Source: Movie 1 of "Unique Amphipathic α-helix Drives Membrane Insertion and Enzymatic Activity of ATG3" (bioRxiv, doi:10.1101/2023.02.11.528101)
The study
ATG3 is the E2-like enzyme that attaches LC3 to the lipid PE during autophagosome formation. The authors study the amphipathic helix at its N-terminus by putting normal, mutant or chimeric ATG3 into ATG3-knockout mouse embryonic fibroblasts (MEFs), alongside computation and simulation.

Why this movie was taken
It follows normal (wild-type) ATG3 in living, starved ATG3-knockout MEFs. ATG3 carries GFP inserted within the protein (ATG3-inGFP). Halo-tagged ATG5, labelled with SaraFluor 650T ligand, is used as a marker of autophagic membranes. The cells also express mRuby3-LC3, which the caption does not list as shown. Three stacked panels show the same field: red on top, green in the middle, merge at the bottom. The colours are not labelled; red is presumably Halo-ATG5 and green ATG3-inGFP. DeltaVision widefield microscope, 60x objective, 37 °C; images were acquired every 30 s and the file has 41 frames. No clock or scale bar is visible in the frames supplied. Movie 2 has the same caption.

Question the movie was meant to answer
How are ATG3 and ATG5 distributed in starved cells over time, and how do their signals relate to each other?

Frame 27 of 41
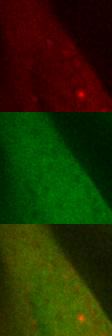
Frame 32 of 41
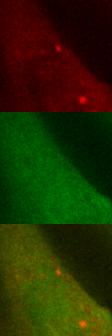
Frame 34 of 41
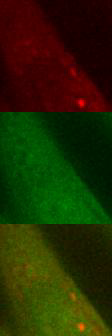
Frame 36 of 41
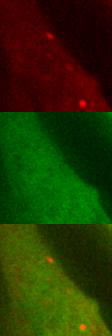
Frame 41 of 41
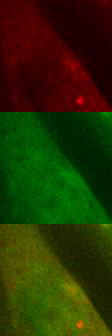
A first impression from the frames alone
A travelling ATG5 assembly may leave a stationary daughter behind at its turning point, and that spot later becomes the only ATG3-raised patch. Seen: the margin ATG5 punctum runs down the edge in frames 32-34, and by frame 34 it is dimmer and stretched. In frame 35 a bright elongated punctum is well back up the edge. In frames 36-39 a weak, slightly elongated spot sits close to the turning point while the bright one stays up the edge. In frame 41 the weak spot's location holds a broad ATG5 patch where ATG3 is also raised. Earlier notes treated the weak spot as a coexisting structure and the patch as a separate late event. Inference: the dimming, stretching and then two signals fit fission, or handover of ATG5 to a resident membrane, followed by a change in that membrane that also gathers ATG3. Against this, 30 s sampling allows two unrelated puncta, and a cortical fold or thicker cytoplasm could raise both signals in frame 41.

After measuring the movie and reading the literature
Apparent autophagy-spot daughter is probably a neighbouring spot
In one event in one cell, a faint autophagy spot near the cell edge looks as if a moving bright spot left it behind, but the brightness does not add up, and a later rise in ATG3 there comes with a similar rise in ATG5, most simply a brief local thickening of the cell.

Tests the claim needs first. Showing that one ATG5 structure split needs faster sampling and depth; showing that ATG3 gathered on the remnant needs a volume marker. Neither exists here. The tests that could be run, ATG5 conservation and the two-colour ratio, came out against the claim. All of this concerns one event in one cell.

What is seen. A bright ATG5 punctum steps down the margin in frames 31-34, and in frame 35 a bright punctum lies about 32 px back up the edge. A weak spot is then present in 6 of 6 frames 35-40, well above margin noise. In frame 41, the last, a broad patch covers that place in both channels. The weak spot is not at the turning point: it first appears about 10 px away, nearer the traveller's frame-33 position, and no excess remains at the turning point.

Did it split? Parent plus weak spot is about twice the frame-34 signal, a change reached by 0 of 36 other links between frames; against frames 32-33 it is about 1.5 times, reached by 0-2 of 36. The traveller itself gains slightly. Link noise is wide enough to hide a modest loss, so this weakens fission without excluding it. The dim, stretched look recurs in frame 39. In this movie 2 of 9 jumps have a weak spot at the vacated place, no more than chance. Against me, the spot was undetected in frames 29-32, and weak spots at vacated places exceed chance in Movies 2 and 3, the second lacking the ATG3 helix; fading and clustering contribute to those counts. I leave a deposit in passing at about 8-10%.

Did ATG3 gather there? Its rise is the largest local one-frame rise in the movie, but ATG5 rises similarly: x1.64 and x1.68 at the patch, x1.62-1.69 and x1.49-1.64 with another background. The patch's red/green ratio equals that of margin cytosol, though not of inner cytosol. With the shared rise removed, the weak ATG5 spot keeps about its earlier excess, 17 against 12 units. The ring-corrected ATG3 rise lies within the range of the helix-deleted control, while 3W and 5W give far larger values. Local thickening or folding is the simplest cause; it is inferred. Defocus is not supported. Weak recruitment remains possible.

The source text and Figure 6 do not report this sequence. The nearest known behaviour is mobile Atg16L1 vesicles that fuse or kiss and run. The likely reading is ordinary: a passing punctum, a weak neighbour, and a shared rise of both labels.

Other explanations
1. Fission or deposit at the turning point (about 5%). For: order of events. Against: no excess there in frame 35, no parent loss.
2. Deposit in passing, near the frame-33 position (about 10%). For: the spot is near that place and undetected before; remnants exceed chance in Movies 2 and 3. Against: summed ATG5 not conserved; in Movie 1 only 1 of the 8 other jumps has a weak spot at the vacated place (2 of 9 in all, chance P 0.26).
3. Two bright puncta, one dimming at (73,72), another entering at (57,44). For: longest jump of the run, 30 s sampling. Against: similar brightness and shape. Unresolved; a form of the preferred explanation.
4. Real ATG3 recruitment in frame 41 (about 10%). For: largest local ATG3 rise in the movie. Against: similar rise in both channels, broad shape, ratio equal to margin cytosol. Ring-corrected ATG3 rise is 0.09-0.13, inside the 10-90% range 0.01-0.21 at ATG5 puncta in the helix-deleted control, which the paper reports as not recruited; 3W and 5W medians are 0.35 and 0.65. The measure therefore sees strong recruitment but cannot exclude a weak one.
5. Compression, bleaching or a repeated frame alone: rejected for the weak spot, present in 6 of 6 non-identical frames; compression may shape its outline.

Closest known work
Nearest: PMC3171170 (passages opened): live Atg16L1 vesicles move and undergo fusion and kiss-and-run. Same: mobile early ATG structures meeting and parting. Differs: fusion is the event studied, not a daughter left behind, and no ATG3. What would be left as new, a deposited ATG5 daughter that later gathers ATG3, is not supported here.
PMC10289646 (passages opened): journal version of the source; no splitting mentioned.
PMC8143212 (only the abstract passage returned): repeated ATG13 translocations in mitophagy; different marker and context.
PMC9562894 (passages opened): DFCP1/ATG13 live imaging with electron microscopy; no moving parent with a daughter in the passages read.
PMC9015699 (methods passages opened): GFP-ATG5 puncta in starvation; no fission in those passages.

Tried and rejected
Could not be run: faster sampling, z-stack, a soluble volume marker, raw undeconvolved data. Run and against fission or neutral: conservation at three apertures with a null of 36 puncta links; excess at the turning point; frames 31 and 39 as stretching controls; jump-and-remnant count in five movies with nulls. Run and against my own reading: remnants above chance in Movies 2 and 3; edge sharpness does not show defocus; the helix-deleted control has a positive median ATG3 rise of 0.11, so the ring measure is not specific. A margin kymograph added only position. Movie 2 bar: a bright bar gives way to small spots in frames 9-11, but a 10-px aperture falls from 9135 to 1643, so mainly loss of signal. Search for a thickness-artefact paper found nothing relevant.

